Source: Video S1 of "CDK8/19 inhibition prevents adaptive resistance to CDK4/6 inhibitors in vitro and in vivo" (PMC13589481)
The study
The authors grow human cancer cell lines, mainly the ER-positive breast cancer line MCF-7, with the CDK4/6 inhibitor palbociclib, with or without inhibitors of the Mediator kinases CDK8/19, and study how the cells respond over days to weeks.

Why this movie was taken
It is part of the description of MCF-7 cells kept for a long time in palbociclib ("palbociclib-adapted"; elsewhere in the paper, 500 nM for 42 days), compared with parental cells. Left panel: parental cells. Right panel: palbociclib-adapted cells. The image is greyscale, apparently transmitted light, with no fluorescent marker mentioned. Coloured overlays were added by the authors to label annotated mitotic divisions; the meaning of individual colours is not given. Images every 5 min for 41.5 h; the clock at the top appears to read hours:minutes:seconds. Scale not given. Whether the drug was present during filming is not stated in the caption.

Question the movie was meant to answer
Do cells in the two populations divide during filming, and how do the number and duration of mitoses compare?

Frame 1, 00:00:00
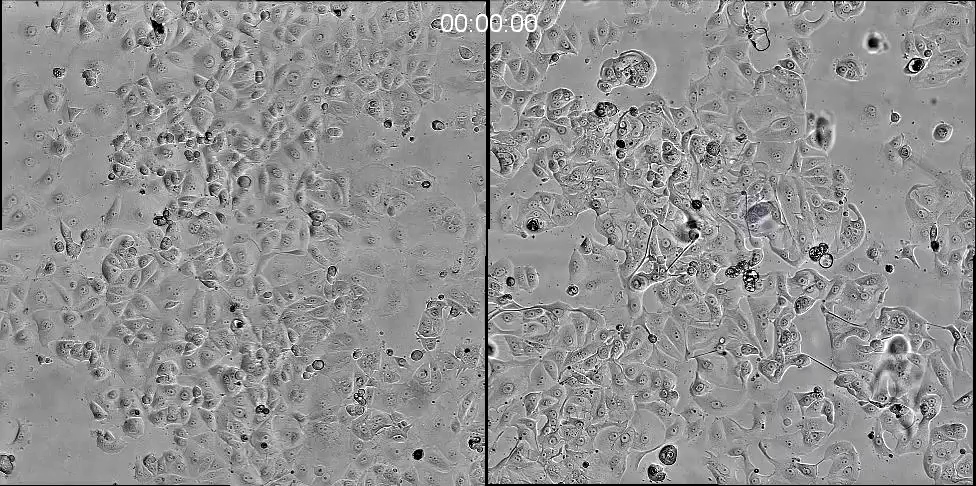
These are two populations of MCF-7 cells, an epithelial breast cancer line whose proliferation is driven largely by oestrogen receptor. Receptor signalling raises cyclin D1, cyclin D–CDK4/6 phosphorylates RB, and the released E2F factors commit the cell to S phase. Palbociclib blocks that step, so sensitive cells stop in G1, often while still gaining mass [PMC10912267]. Adapted cells that divide in the drug must have restored RB inactivation or bypassed it, for example through cyclin E–CDK2. Mitosis itself does not need CDK4/6, so division counts report how many cells get through the cycle, while mitotic duration reports how readily chromosomes attach and satisfy the spindle checkpoint. Sampling every 5 min should resolve rounding and cleavage.

At the start, most cells in both populations are in interphase: flat and attached, with intact nuclei and dark nucleoli that suggest active ribosome production. Parental cells form a sheet that is crowded through its middle and thinner, with some gaps, at its flanks. Adapted cells lie in islands separated by bare substrate, with some vacuolated cells, long taut processes and many broad cells; enlargement would fit growth outpacing division, if both panels share one scale. The two fields hold similar numbers of cells, the parental one perhaps a fifth more. The authors already mark one adapted cell. Other round, refractile cells could be mitotic, dying or loosely attached; only their next steps will tell.

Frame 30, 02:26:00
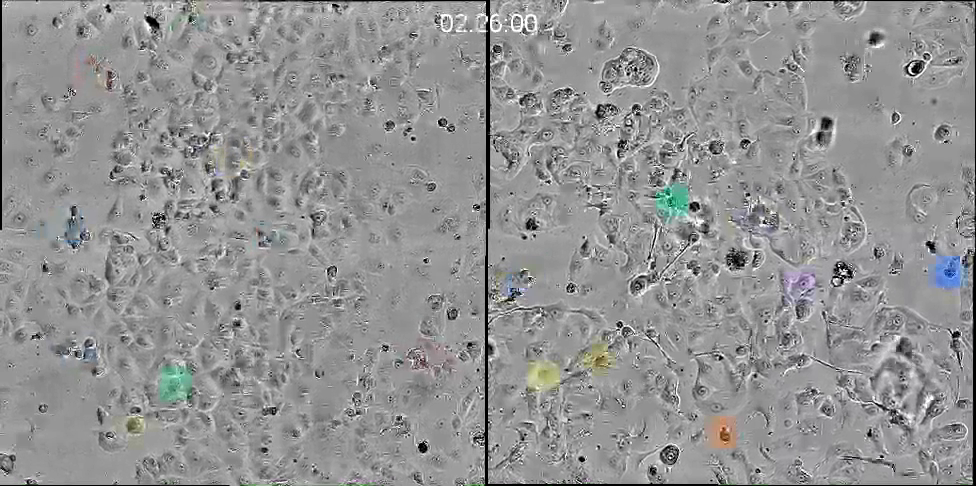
Both populations are dividing, so the adapted cells are not uniformly held in G1. By 02:26 the authors have marked roughly eight or nine divisions among parental cells and about eight among adapted cells, scattered and staggered in time, which suggests unsynchronised cycling. S and G2 usually take many hours, so these cells probably passed the G1/S control before filming began. Whether they did so in palbociclib depends on the drug schedule, which is not given.

The adapted cell marked at the start is a large, dark body that stays marked for at least 70 minutes; by 01:30 its mark has faded and two compact bodies seem to lie there, probably daughters, though residual overlay blurs them. One parental mark lasts about 30–50 minutes, but marks are only a proxy, and two examples cannot establish a difference in mitotic length.

The clumped, vacuolated round cells in the adapted culture stay rounded without visible cleavage, so dying or detached cells seem likelier than mitotic ones.

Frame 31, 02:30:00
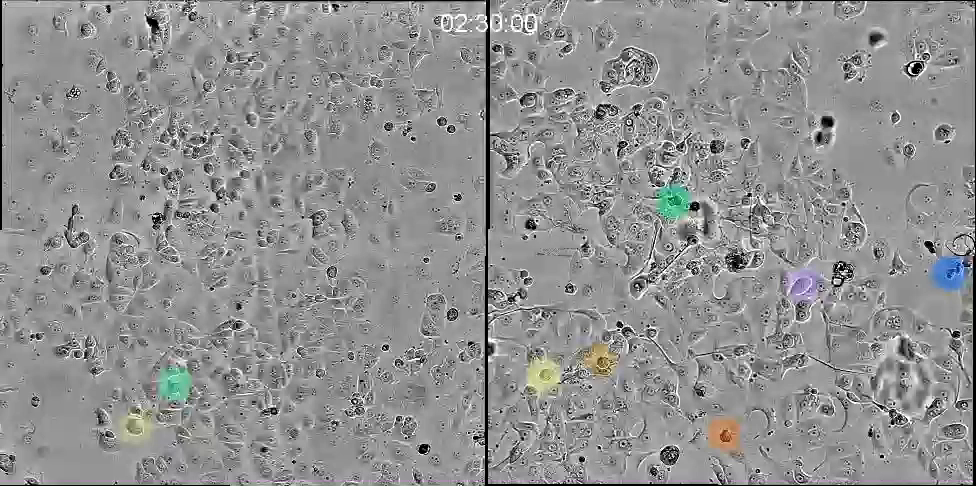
At most one imaging step passes here, and no cell can be seen to complete a division, as expected when mitosis lasts tens of minutes. The clearer image shows which divisions are current: two parental and six adapted cells carry a mark, all of them already marked in the previous frame. The faint tints elsewhere at 02:26 were residue of older marks, so the earlier tally is cumulative and approximate.

The number of cells in mitosis at once depends on both how often cells enter and how long they stay. More marked adapted cells, in a culture that looks sparser, could therefore mean more frequent entry, slower passage through mitosis, or chance. One moment cannot separate these.

Around them, many broad, flat adapted cells keep distinct nuclei with prominent nucleoli, so most of this population remains in interphase; appearance alone cannot tell cycling cells from those held in G1.

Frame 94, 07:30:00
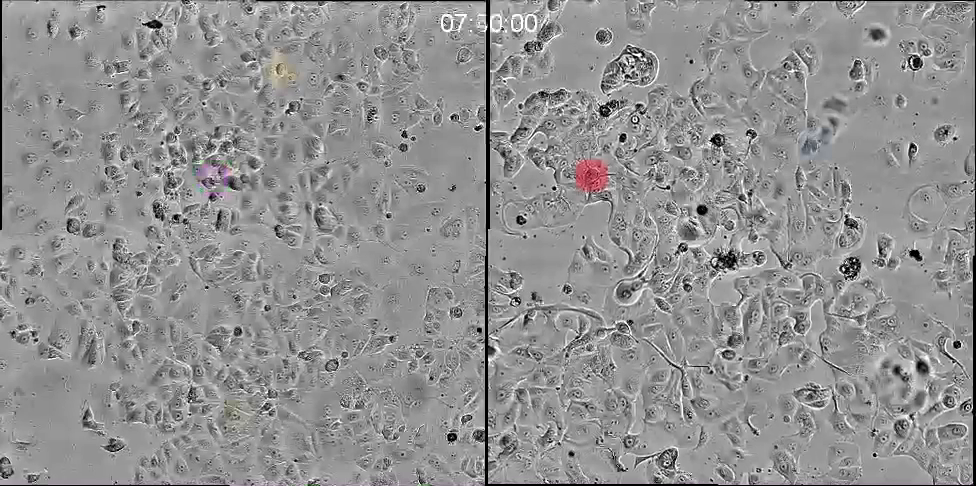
Both populations keep sending scattered cells through mitosis, and adapted cells complete it. Two adapted cells still marked at 03:20, after at least 50 minutes, have each been replaced by two small adjacent bodies by 04:10, which fits cytokinesis. So their spindle checkpoint was probably satisfied, letting APC/C trigger anaphase. A parental cell also stays marked from 02:30 to 03:20, so these examples show no clear difference in mitotic length. Marks may also cover flat cells before rounding, making them imperfect timers.

About five or six new marks appear in each population, but entry is uneven: the adapted culture has none visible at 05:10, then two at 06:00. The six seen at 02:30 were therefore a transient cluster, not a sustained excess. Five hours is probably still within S plus G2, so these cells could have passed the G1/S control before filming.

The vacuolated, rounded clumps among the adapted cells remain undivided for five hours, strengthening the case that they are dying or dead.

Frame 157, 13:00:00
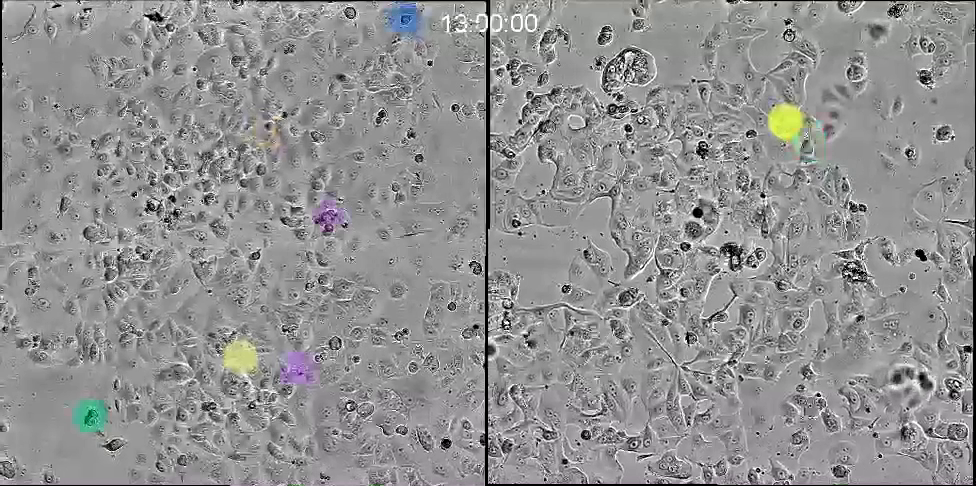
Parental cells now enter mitosis about twice as often as adapted cells: roughly 17 gain new marks over these 5.5 h, against about eight. At 13:00 five parental cells are marked and only one adapted cell. The parental field holds only slightly more cells, so this begins to look like a lower rate per adapted cell, though the numbers are small.

Some adapted cells are slow to leave mitosis. One stays marked from 10:20 to 13:00, at least 160 minutes, and another for about 135, whereas most parental marks here last 60–75 minutes. One parental mark still lasts about 105, so the ranges overlap. The marks are fair timers: several parental cells become spherical within 10–15 minutes of being marked, and a pair of compact bodies is exposed as the mark clears. The delayed adapted cells probably still have unattached chromosomes keeping APC/C inhibited, perhaps after replication stress, which follows release from a long CDK4/6-inhibitor arrest in other work [PMC8922273].

One adapted cell is replaced by small adjacent bodies by 09:30, which fits division, but by 10:00 they look like a single compact body, marked again from about 10:40. That is far too soon for a daughter's full cycle, so a repeat annotation, a neighbour or a cleavage that regressed is likelier.

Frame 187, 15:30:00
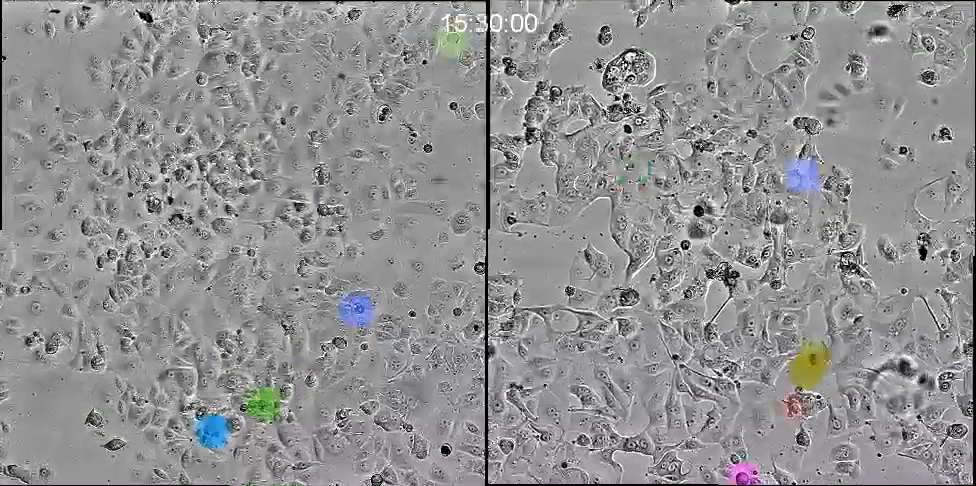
The slow adapted cell at the edge of its island has probably finished dividing, so its delay was not a permanent mitotic arrest. Its mark clears at about 13:30, after just over three hours, exposing a lobed body that resolves into two adjacent rounded bodies by 15:30. If these are daughters, APC/C was eventually activated and cytokinesis followed, but they remain rounded and granular about two hours later, so re-adhesion looks slow. Whether chromosomes segregated correctly is not visible.

The parental lead in entry does not persist: about four parental and five adapted cells gain marks. All five parental marks present at 13:00 clear by 13:50, and new ones begin around 14:15, as expected of unsynchronised cycling.

Three further adapted cells stay marked for roughly 105–120 minutes without clear cleavage, while the longest new parental mark has lasted about 75. Slower adapted mitosis remains plausible, though these marks are few and some are unfinished.

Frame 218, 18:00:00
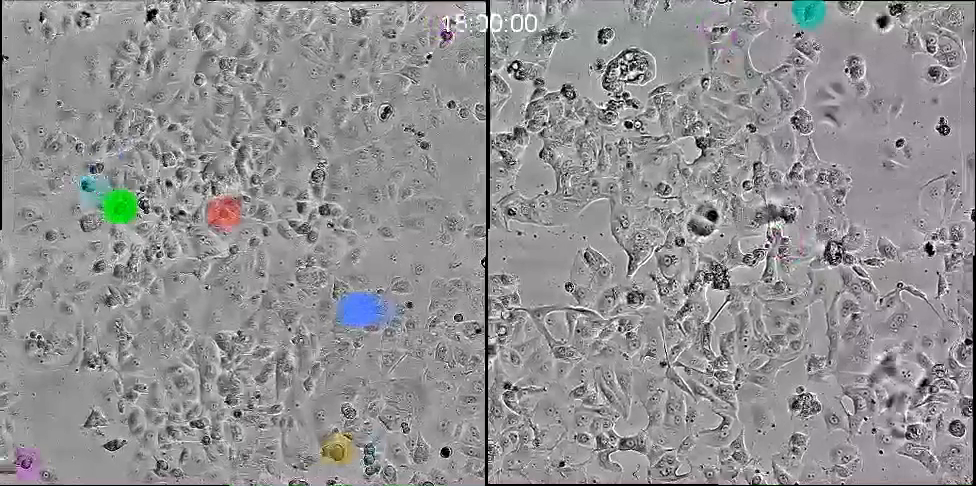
Parental cells again enter mitosis more often: about a dozen gain new marks, against about six adapted cells, and at 18:00 six parental cells are marked but only one adapted cell. The two fields hold similar numbers of cells, so adapted cells are probably entering less often per cell in this interval.

Long marked periods are not peculiar to adapted cells. One parental cell stays marked throughout these 2.5 h and another for nearly as long, whereas the longest adapted marks last roughly 95–100 minutes, one still open. If marks track mitosis, a few parental cells also satisfy the spindle checkpoint slowly. Most parental marks, though, are shorter, at about 50–85 minutes.

Two touching adapted cells are marked together but lose their marks at different times, perhaps near-synchronous sisters. Another leaves a granular clump beside bodies already there, so division and death cannot be separated.

The presumed daughters at the island edge remain rounded and granular after four hours and by 17:30 have drawn together into one rounded cluster. Successful division is therefore less secure; death after mitosis, or daughters that failed to separate, is possible.

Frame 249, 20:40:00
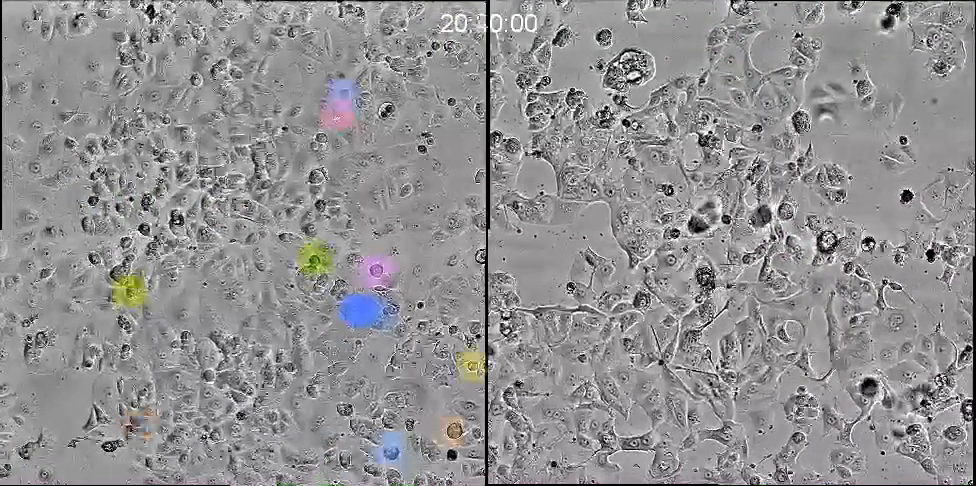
Mitotic entry in the adapted culture has paused, while parental cells continue to divide. About nine parental cells gain marks, mostly between 19:30 and 20:20, but no new adapted mark is visible; the last began at about 16:50, and the one present at 18:00 clears by about 19:00. If few adapted cells are passing G1/S, gaps like this are expected. Chance could also explain it, as few adapted cells divide at any time, and the lull at 05:10 was brief. The adapted cells remain spread, with distinct nuclei and nucleoli, so the pause does not reflect general death.

One parental cell loses its mark at about 19:05, leaving two compact bodies side by side, probably daughters after roughly 80 minutes marked. Another parental mark, seen at 19:50 and 20:10, is gone by 20:40, after about 65 minutes.

One parental cell stays marked for all 160 minutes; its mark began at about 14:25, so it has lasted over six hours. The opaque overlay hides its state, so either prolonged arrest or a lingering annotation could explain it; it is poor evidence about mitotic length.

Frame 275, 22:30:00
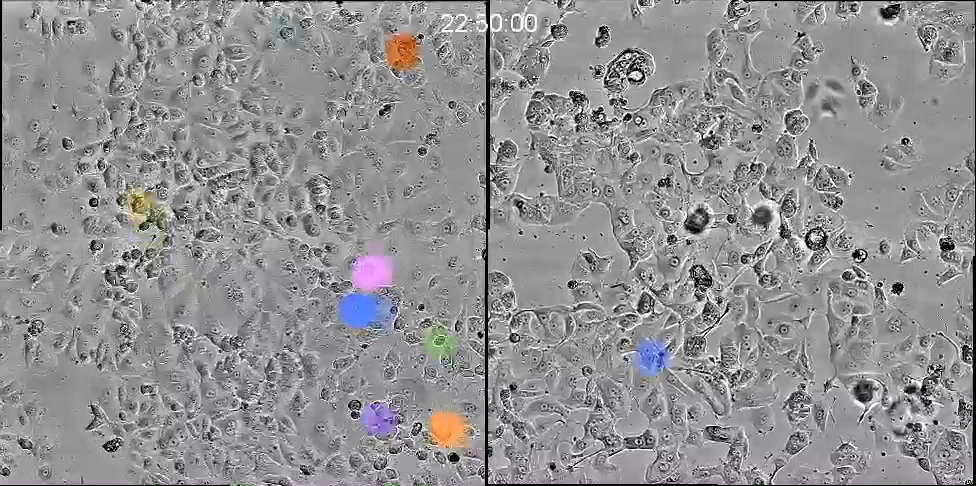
Adapted cells can still enter mitosis: one cell in the lower part of the island gains a mark at about 21:45 and keeps it to the end, nearly five hours after the previous adapted cell gained one, so this was a lull rather than a shutdown. Dividing cells at this stage are informative. S plus G2 usually takes perhaps 10–15 h in lines like MCF-7, so this cell probably passed G1/S during filming, unless its S or G2 is unusually prolonged. Whether palbociclib was present remains unknown.

Parental cells keep entering more often, with about six new marks against this one. One is first marked around 20:45 and clears by about 22:00. Another became spherical at about 20:30, is still a smooth sphere at 22:20 and is still marked at the end, more than two hours after rounding. Its spindle checkpoint is probably slow to be satisfied, so long mitoses occur in parental cells too.

The longest-marked parental cell has now been marked for more than eight hours if it is the same one, which makes a lingering or overlapping annotation likelier than a single mitosis.

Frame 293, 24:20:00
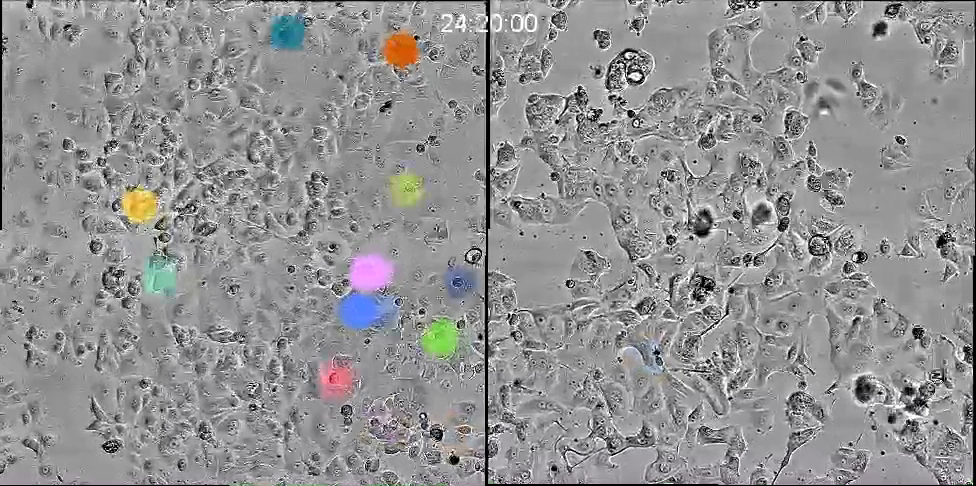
Parental cells keep entering mitosis while the adapted culture falls quiet again. Five parental cells gain or strengthen marks, one already faint at the start, and ten are marked by 24:20. The only marked adapted cell loses its mark at about 23:05, after roughly 80 minutes, and none replaces it; residual overlay hides whether it cleaved. With similar cell numbers in the two fields, this fits sparse, irregular G1/S passage among adapted cells.

One parental cell ends a long mitosis: spherical since about 20:30, it loses its mark at 23:05 and leaves two compact adjacent bodies, as expected after cytokinesis roughly two and a half hours after rounding.

The new parental marks deepen the longer a cell stays marked. They first appear over cells that are flat or just rounding, and most become compact and sharply outlined within about 10–30 minutes. A ring with a dark centre beneath a mark is therefore more likely a whole rounded cell than a nucleus with its nucleolus. Most of the ten marks probably cover mitotic cells, but two have lasted more than four hours and may be lingering. The earlier clock looks closer to 22:50, making this interval about 90 minutes.

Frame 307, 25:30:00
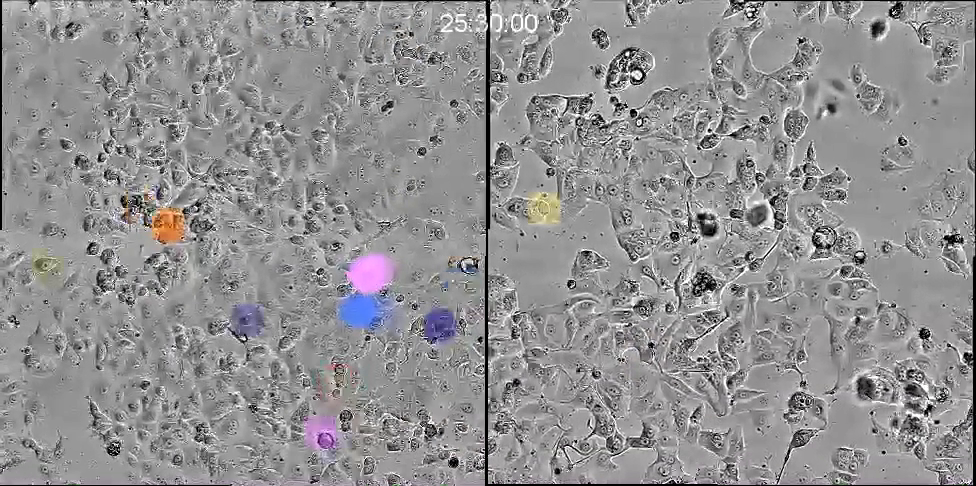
Many parental cells leave mitosis together in this interval, while one adapted cell appears to approach or enter it. Eight of the ten parental marks clear over 70 minutes and five new ones appear, so the crowd at 24:20 was a temporary cluster of cells. One cleared cell, compact and rounded under its mark until 25:00, is replaced by a stack of small adjacent bodies by 25:20. That fits anaphase and cytokinesis within about 20 minutes, though residual overlay blurs the daughters.

Another parental cell, oval when faintly marked at 24:40, has become a sharply outlined sphere by about 25:05, as expected when it weakens its adhesions and stiffens its actomyosin cortex for mitosis. Its mark began only about 20 minutes before full rounding, so in this cell it overstates mitosis only slightly.

The adapted cell, at an island edge, gains a mark at about 24:40, some three hours after the previous adapted entry. By 25:30 an oval outline shows under the mark, but the cell around it still looks spread and no cleavage is visible. Adapted cycling is sparse but continuing.

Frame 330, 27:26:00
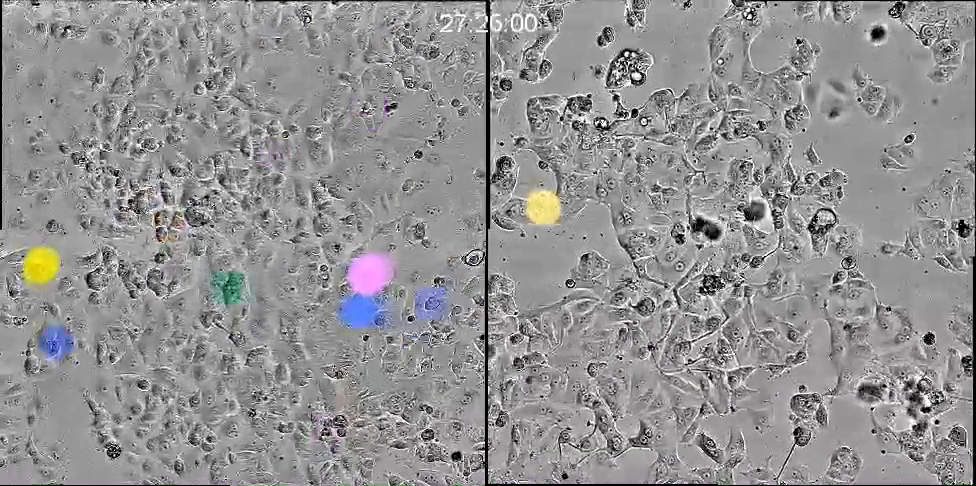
Parental cells continue to pass through mitosis, while one adapted cell seems slow to finish. Four of the earlier parental marks clear and five new ones appear; two of the new ones fade by 27:26, after roughly 55–65 minutes. No second adapted cell enters.

The sharply rounded parental cell gives a good timer: spherical by about 25:05, it loses its mark at about 26:25, and small adjacent bodies follow. That fits roughly 75–80 minutes from rounding to exit, probably with division. Another cleared mark exposes several crowded bodies, but residual overlay prevents counting daughters.

The adapted cell has been marked for about 165 minutes, with no exposed daughters yet. If the oval outline seen by 25:30 was the mitotic cell rather than its nucleus, slow chromosome attachment could be keeping the spindle checkpoint active. But the cell around it still looked spread, and the opaque overlay now hides it, so a lingering annotation remains possible. One parental cell, first marked while flat, also stays marked for nearly two hours, so the ranges still overlap.

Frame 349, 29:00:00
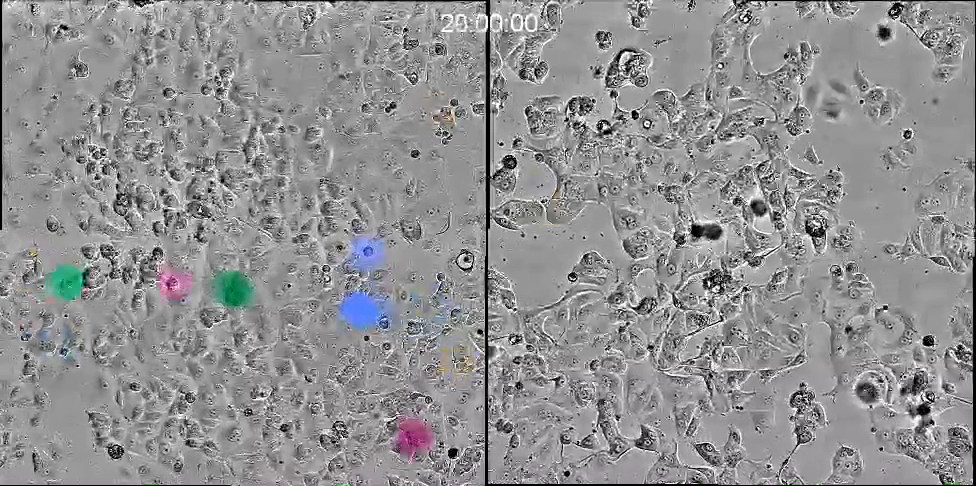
The slow adapted cell has probably left mitosis. Its mark clears at about 29:00, after a little over four hours, exposing flat, spread cells that share a visible border rather than a rounded cell or compact pair. They could be daughters that finished cytokinesis and re-adhered under the opaque mark, or one could be a neighbour already beside it. Either way, the mark probably outlasted rounding, so four hours is an upper bound and the case for a long checkpoint delay weakens. With no new entry, the adapted culture is again without marked cells.

Parental cells keep a steady turnover: six gain marks and six lose them, including two that do both, leaving six marked at 29:00. One of those two gives a clean timing: a thin, attached cell at 27:50, it is compact and round by about 28:05 and has become two adjacent bodies by 28:55. That fits rounding, chromosome attachment and cleavage within about an hour. Another parental mark clears at about 27:50 after roughly eight hours, with no clear pair beneath it, so it probably lingered beyond mitosis. Two parental marks persist throughout, so marked times still vary widely there too.

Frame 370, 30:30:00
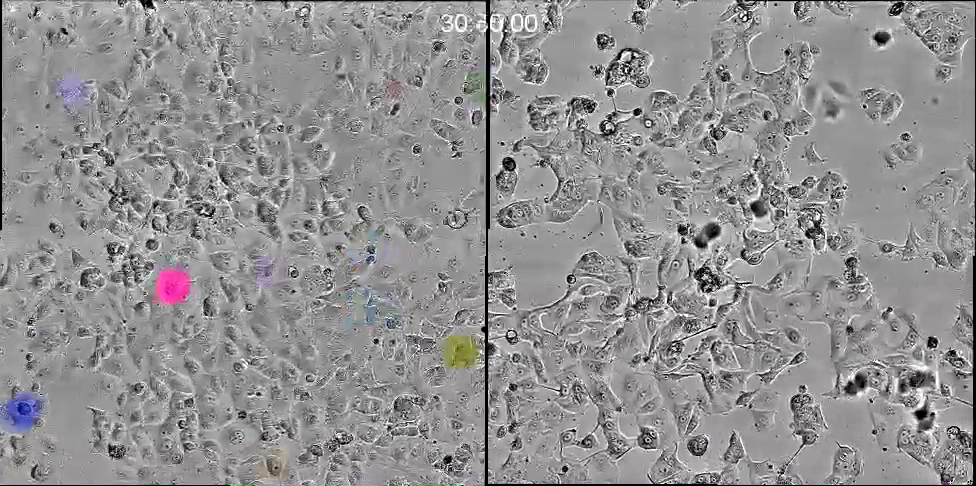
Parental cells keep feeding new cells into mitosis while the adapted culture stays quiet. Five of the six parental marks clear and seven new ones appear, four by about 30:10 and three only faintly at the end. No adapted cell gains a clear mark, so six hours have passed since the last adapted entry, the longest gap so far. One unmarked adapted cell near the lower island edge looks rounder by 30:30, but only its next steps will show whether it is entering mitosis. (The final clock looks nearer 30:40.)

One parental cell completes a long mitosis. It was rounded by about 28:15, stays a small sphere with a dark centre until the deepening overlay hides it near 30:00, and leaves two compact adjacent bodies from about 30:20, roughly two hours after rounding. A second is compact and round from 29:05 and still marked at the end. In both, the dark-centred outline is the whole rounded cell rather than a nucleus, so chromosome alignment probably took longer here than in cells that finish within an hour.

The parental mark that had lasted about 16 h clears at the same moment, 30:20, exposing no clear pair, so it was probably a lingering annotation rather than one mitosis.

